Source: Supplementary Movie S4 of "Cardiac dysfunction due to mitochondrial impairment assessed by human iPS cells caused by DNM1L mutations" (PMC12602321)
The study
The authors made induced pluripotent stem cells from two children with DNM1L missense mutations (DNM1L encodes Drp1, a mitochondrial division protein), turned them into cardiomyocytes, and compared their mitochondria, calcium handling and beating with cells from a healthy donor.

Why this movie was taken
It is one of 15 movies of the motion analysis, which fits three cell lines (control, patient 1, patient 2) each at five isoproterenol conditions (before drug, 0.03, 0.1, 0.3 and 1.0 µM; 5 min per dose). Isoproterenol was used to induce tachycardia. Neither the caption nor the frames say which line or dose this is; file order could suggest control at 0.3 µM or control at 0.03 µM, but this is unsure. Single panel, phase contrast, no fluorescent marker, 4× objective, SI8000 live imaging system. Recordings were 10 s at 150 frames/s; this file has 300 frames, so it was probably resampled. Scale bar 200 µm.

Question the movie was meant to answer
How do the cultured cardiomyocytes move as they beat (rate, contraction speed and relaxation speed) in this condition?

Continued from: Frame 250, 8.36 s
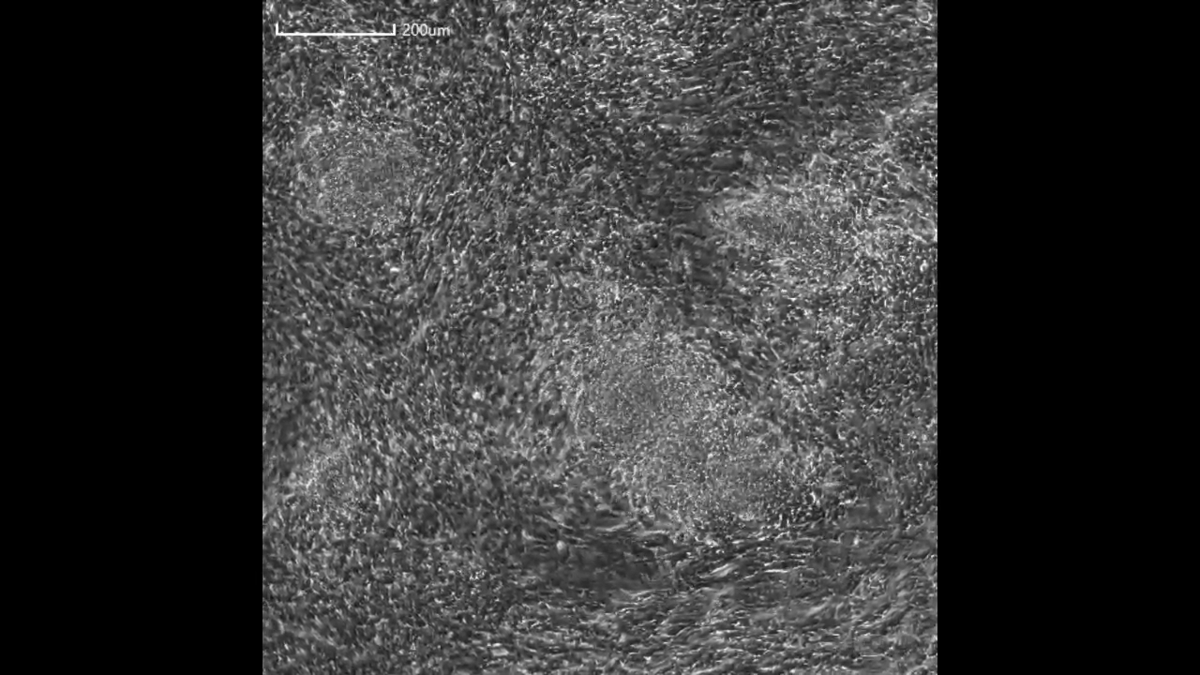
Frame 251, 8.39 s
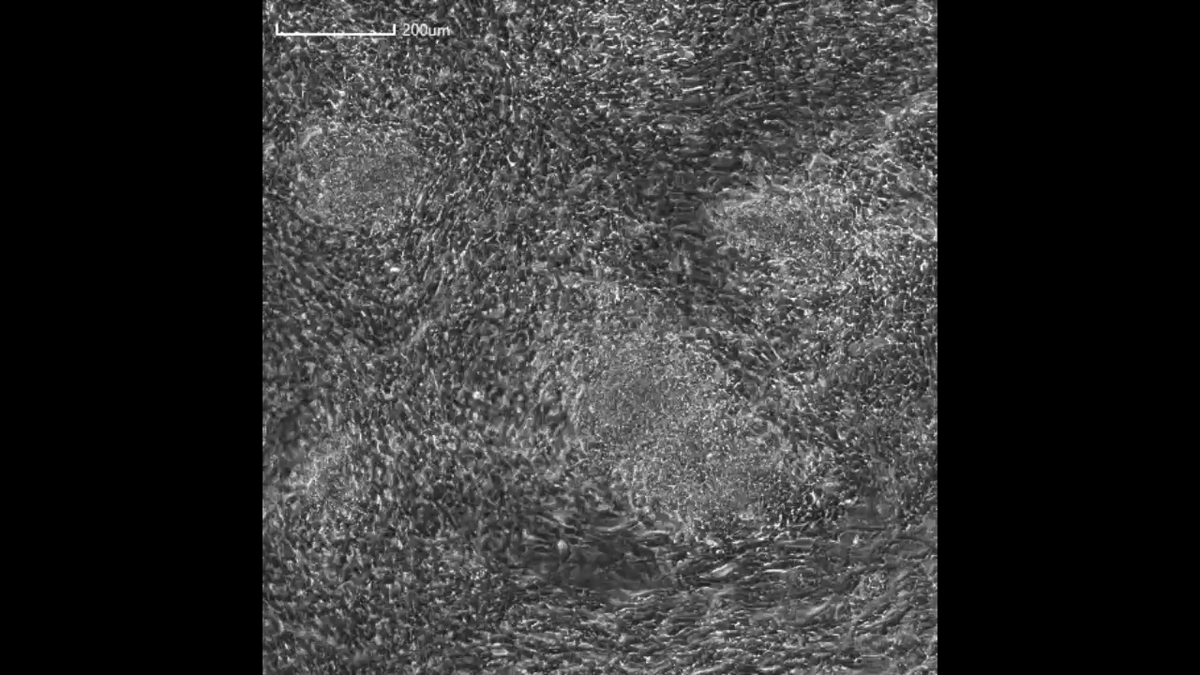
The sheet is starting its next contraction, when the 0.44 s cycle predicted. In 0.03 s the cell below the central thick patch has moved about 1.5-2 µm inward, roughly a quarter of a full stroke, and the tissue just above the patch has moved by about as much. Calcium release has probably begun there and cross-bridges are recruiting quickly.

The upper cell, about 300 µm from the lower one, has only begun to recover from its small outward slip, and the far part of the sheet on that side is still held slightly outward. The lower cell is therefore not a lone leader: tissue on both sides of the patch margin starts together, and the upper cell's region lags. The finer texture now visible comes from video compression, not shortening. Because this order recurs, it is probably built into the sheet: the margin may be activated first, or the far side may be held back by opposing pull. Motion alone cannot locate the pacemaker.

The on-time onset supports steady pacemaking near 136 beats per minute, without revealing whether isoproterenol sets that rate.

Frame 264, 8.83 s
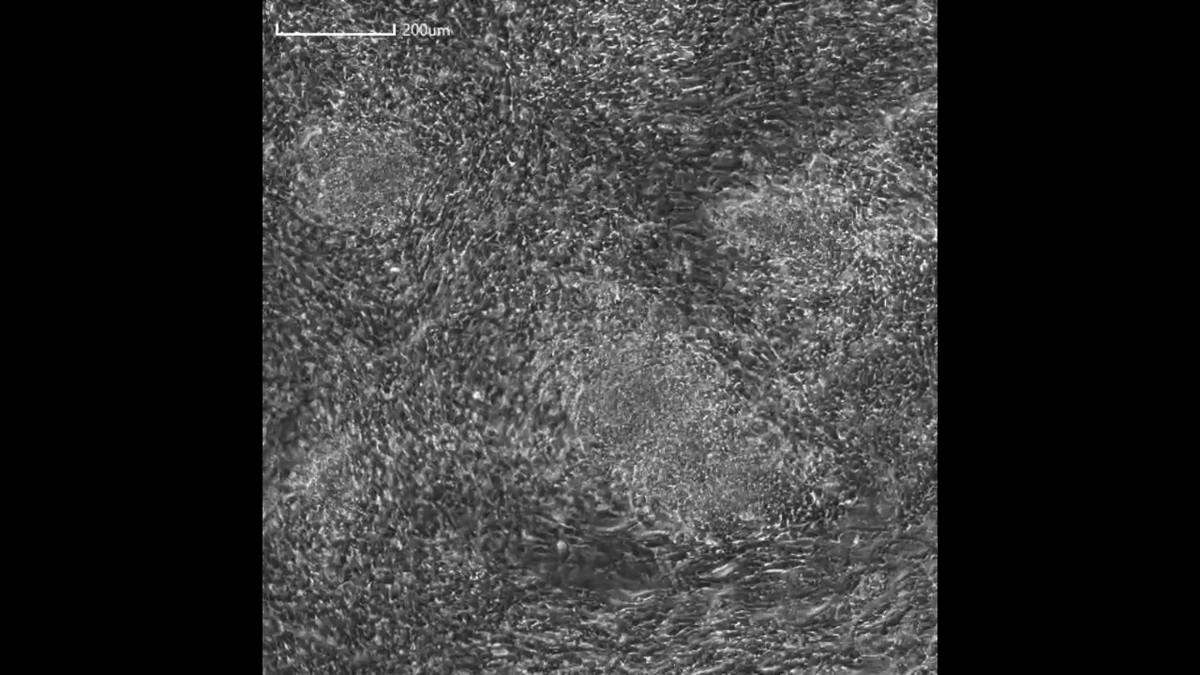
The sheet completes the beat that was starting at 8.39 s and returns to diastole. The cell below the central thick patch is furthest inward at 8.46-8.49 s, about 7 µm from rest. It is recoiling by 8.52 s, mostly back by 8.59 s, at rest from about 8.66 s, and shows no new inward stroke at 8.83 s. Shortening is therefore quick and most of the recovery takes roughly 0.1 s, fitting prompt calcium removal and cross-bridge detachment.

The upper cell moves nearly 5 µm, is still near its furthest point at 8.52 s and settles between 8.62 and 8.69 s. This repeated lag supports local mechanics or dragging by neighbours, although slower calcium removal there remains possible.

A 0.44 s cycle would put the foot of the next stroke at about 8.83 s, so the lower cell's stillness there is within one frame of schedule and is not evidence of delay. The far part of the sheet has already slipped about 0.7 µm away from the patch, as it did just before the last stroke, so a contraction is probably imminent. Rate remains close to 136 per minute, with line and drug effect undetermined.

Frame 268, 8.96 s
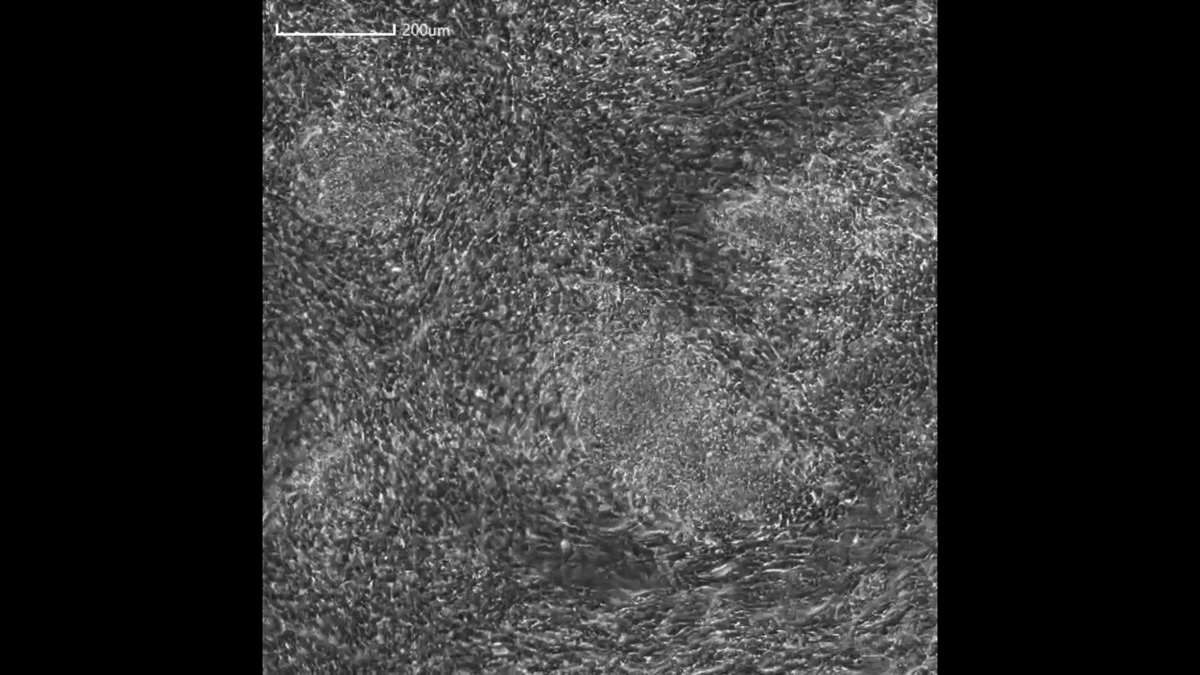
The sheet contracts again, on schedule, and is just starting to relax. The cell below the central thick patch moves about 5 µm inward by 8.86 s, reaches about 7 µm by 8.89 s, stays there at 8.93 s and has returned by about 1 µm at 8.96 s. Half of its stroke is done at about 8.85 s, 0.44 s after the same point in the previous beat, so no beat was dropped and none came late. Rapid calcium release and cross-bridge recruitment probably drive the steep start, and the near-stationary top is probably where force generation and calcium removal balance.

The upper cell has moved only 1-2 µm at 8.86 s and is still at its furthest point, about 4.5 µm in, at 8.96 s. Its lag of several hundredths of a second again seems too long for conduction alone, favouring dragging or local compliance.

Nineteen cycles since the onset near 0.42 s average 0.44 s, so pacemaking remains near 136 beats per minute, with any variation between beats only a few milliseconds and close to what 30 frames/s can resolve. Whether isoproterenol sets this rate remains undetermined.

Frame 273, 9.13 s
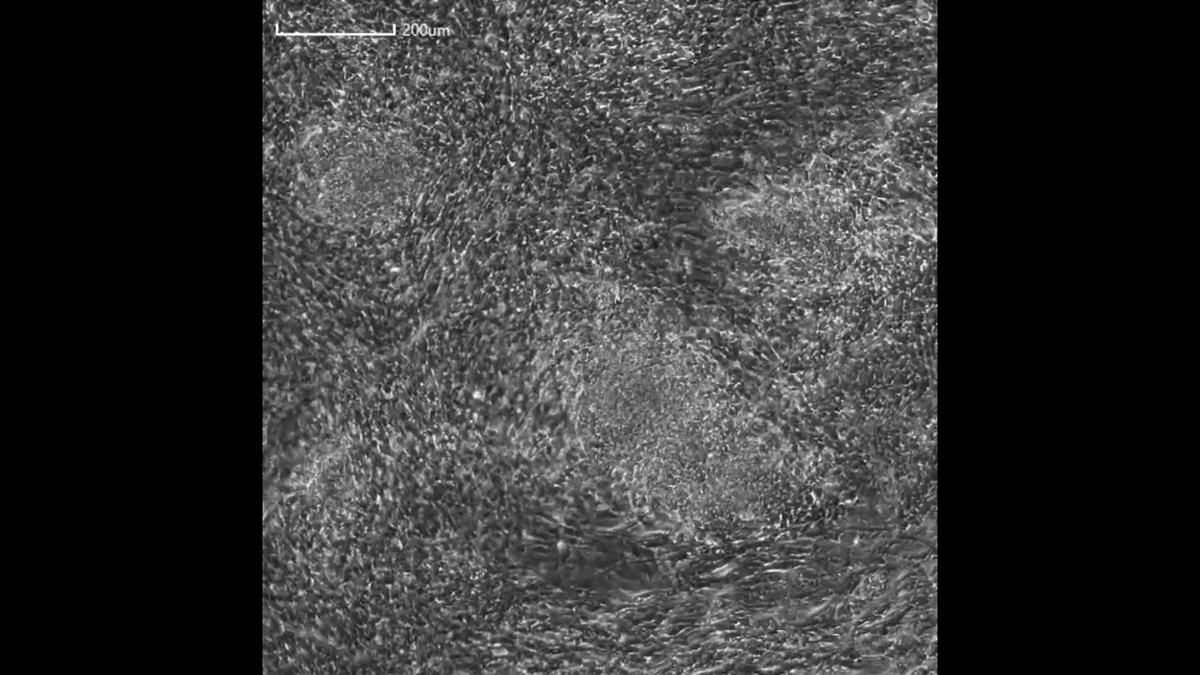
The sheet relaxes from the beat that peaked near 8.9 s and settles into diastole. The cell below the central thick patch slides back 5-6 µm, mostly by 9.06 s, then stays in place to 9.13 s. The upper cell returns about 4.5 µm over a similar period and settles between 9.09 and 9.13 s. The upper cell is about halfway back some 0.03-0.04 s after the lower one, the same lag as in earlier beats, so it follows rather than relaxing in step; dragging by neighbours or somewhat slower local recovery could both produce this.

Return takes roughly 0.1 s, compared with about 0.05 s for most of the inward stroke. Calcium reuptake and cross-bridge detachment probably set much of that slower pace, with elastic attachments supplying the recoil. The beat has relaxed as fully as earlier ones, with no visible residual shortening. No new stroke has begun, as expected if the next onset falls near 9.3 s. Line and drug effect remain undetermined.

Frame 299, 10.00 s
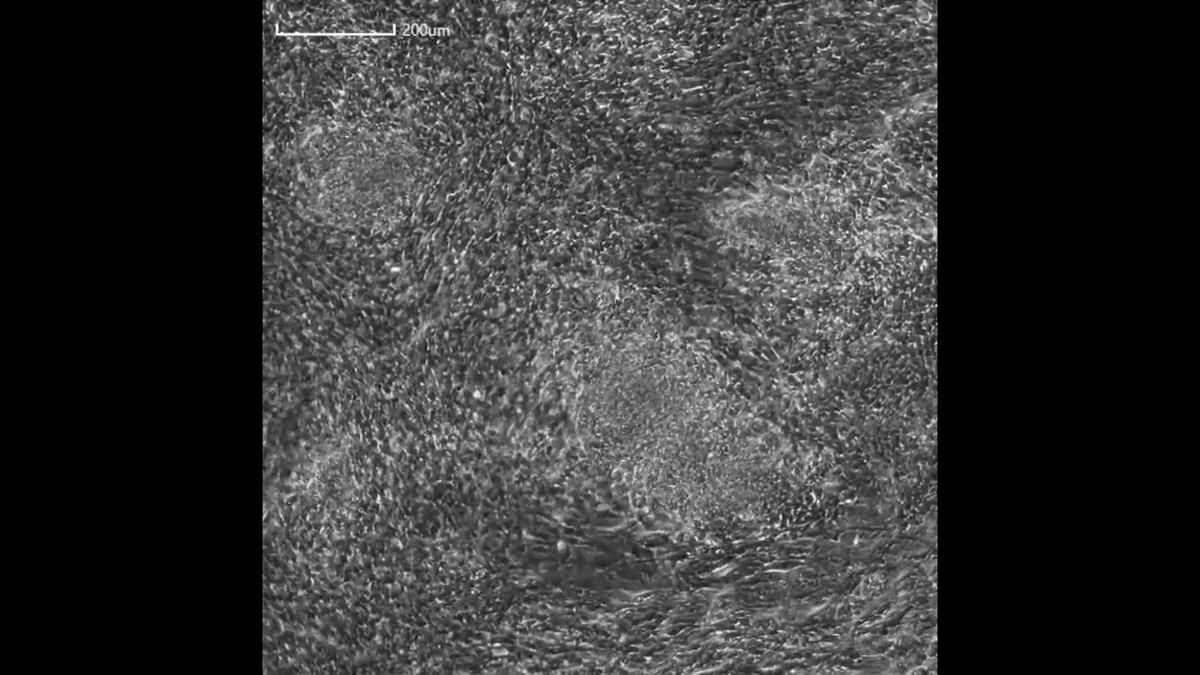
The sheet ends the recording in diastole, having completed two more beats on schedule. The first has the cell below the central thick patch 4-5 µm inward at 9.30 s, at its 7 µm peak by 9.33-9.36 s and back at rest by about 9.53 s. In the second the cell rests until 9.70 s, is about 3 µm inward at 9.73 s, peaks at about 7 µm at 9.80 s, is mostly back by 9.90 s and is at rest from 9.97 s. Shortening again outpaces relaxation, as expected if calcium release recruits cross-bridges faster than SERCA and sodium-calcium exchange clear calcium.

The upper cell moves about 4.5 µm in both beats, again starting and settling later, so the uneven pull persists to the end.

Onset near 9.72 s lies two 0.44 s cycles after the one near 8.83 s and 21 after the one near 0.42 s. Pacemaking therefore stays near 136 per minute, with no visible fatigue over 10 s. Within this movie alone, isoproterenol's contribution, the line and mitochondrial function remain undetermined.

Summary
This confluent sheet of iPS-derived cardiomyocytes works as one coupled, spontaneously paced tissue. It makes 23 contractions in 10 s, none dropped. The recording opens during a contraction, which peaks by 0.07 s and has relaxed by 0.34 s; the sheet is resting again at 10.00 s. In each beat, cells beside the central thick patch are drawn in within about 0.08 s, recoil over roughly 0.1-0.15 s, then rest for about 0.2 s. The cell below the patch travels 7.0-7.4 µm in all but one early, poorly resolved beat. A hold at 0.57-0.70 s is repeated video frames, not biology.

In cardiomyocytes, calcium release recruits cross-bridges; SERCA and sodium-calcium exchange then clear calcium, and elastic attachments help restore length. Stable excursions and resting positions suggest that this cycling, and the ATP it needs, keep pace over 10 s. Calcium, voltage and mitochondria were not seen.

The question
Rate is clear: contractions are 0.442 s apart, 136 beats per minute, varying by only about 4 ms, near the timing limit. Contraction is faster than relaxation: the cell below the central patch makes most of its inward stroke (10-90%) in about 0.05 s, at up to roughly 130-150 µm/s, and most of its return in about 0.1 s, at up to roughly 70-85 µm/s. These are local values, limited by 30 frames/s.

This movie alone cannot show a drug effect, but Movies S1 to S5 show the same field, shifting slightly and steadily in file order, and beating at about 49, 53, 141, 136 and 120 per minute. If file order is dose order, S1 is the pre-drug baseline and this is 0.3 µM isoproterenol. The sheet then beats 2.8 times faster than at baseline. The lower cell's stroke is shorter-lived (about 0.14 against 0.19 s at half height) and quicker inward (about 130 against 95 µm/s), over a similar or slightly smaller distance. Its return speed is not clearly raised. The line is probably the first listed, control, but nothing in the frames confirms it, so no DNM1L effect can be read here.

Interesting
First, the thick patches move by only about 1 µm or less, while the sheet beside and above the central patch is pulled 5-8 µm toward it, and the strip between two patches moves 5-6 µm toward the neighbouring patch. Area shrinks most, by roughly 5%, along the near margin of the central patch, and parts of the sheet farther out stretch slightly. The margin probably shortens actively and the surroundings are partly dragged; whether the patch interior contracts isometrically or is a stiff or non-myocyte anchor is open. Calcium imaging, traction force microscopy and troponin T with vimentin staining would help.

Second, most of the moving sheet starts inward nearly together, but a region about 300 µm from the lower cell reaches half its stroke about 0.025 s later and peaks about 0.06 s later. At conduction speeds reported for similar sheets, 0.1-0.2 m/s (PMC7844414, PMC7511828), excitation would cross that distance in 1-3 ms. Before the strokes, this side of the sheet slips up to 1 µm away from the patch, so tissue beyond the field probably starts to shorten first and opposes the inward pull. The lag and the slip are well supported; the cause is a guess. Voltage mapping alongside motion at 150 frames/s and a wider field could test it.

Third, the beat is very regular, with no alternation between strong and weak contractions. In other iPS-derived cardiac sheets, 1 µM isoproterenol produced such alternation, attributed to calcium overload of the sarcoplasmic reticulum (PMC11666346). Its absence here could mean one dominant pacemaker region and calcium release that recovers fully between beats, though the culture conditions differ. Longer recordings, faster electrical pacing and HCN or SERCA inhibition would probe it.

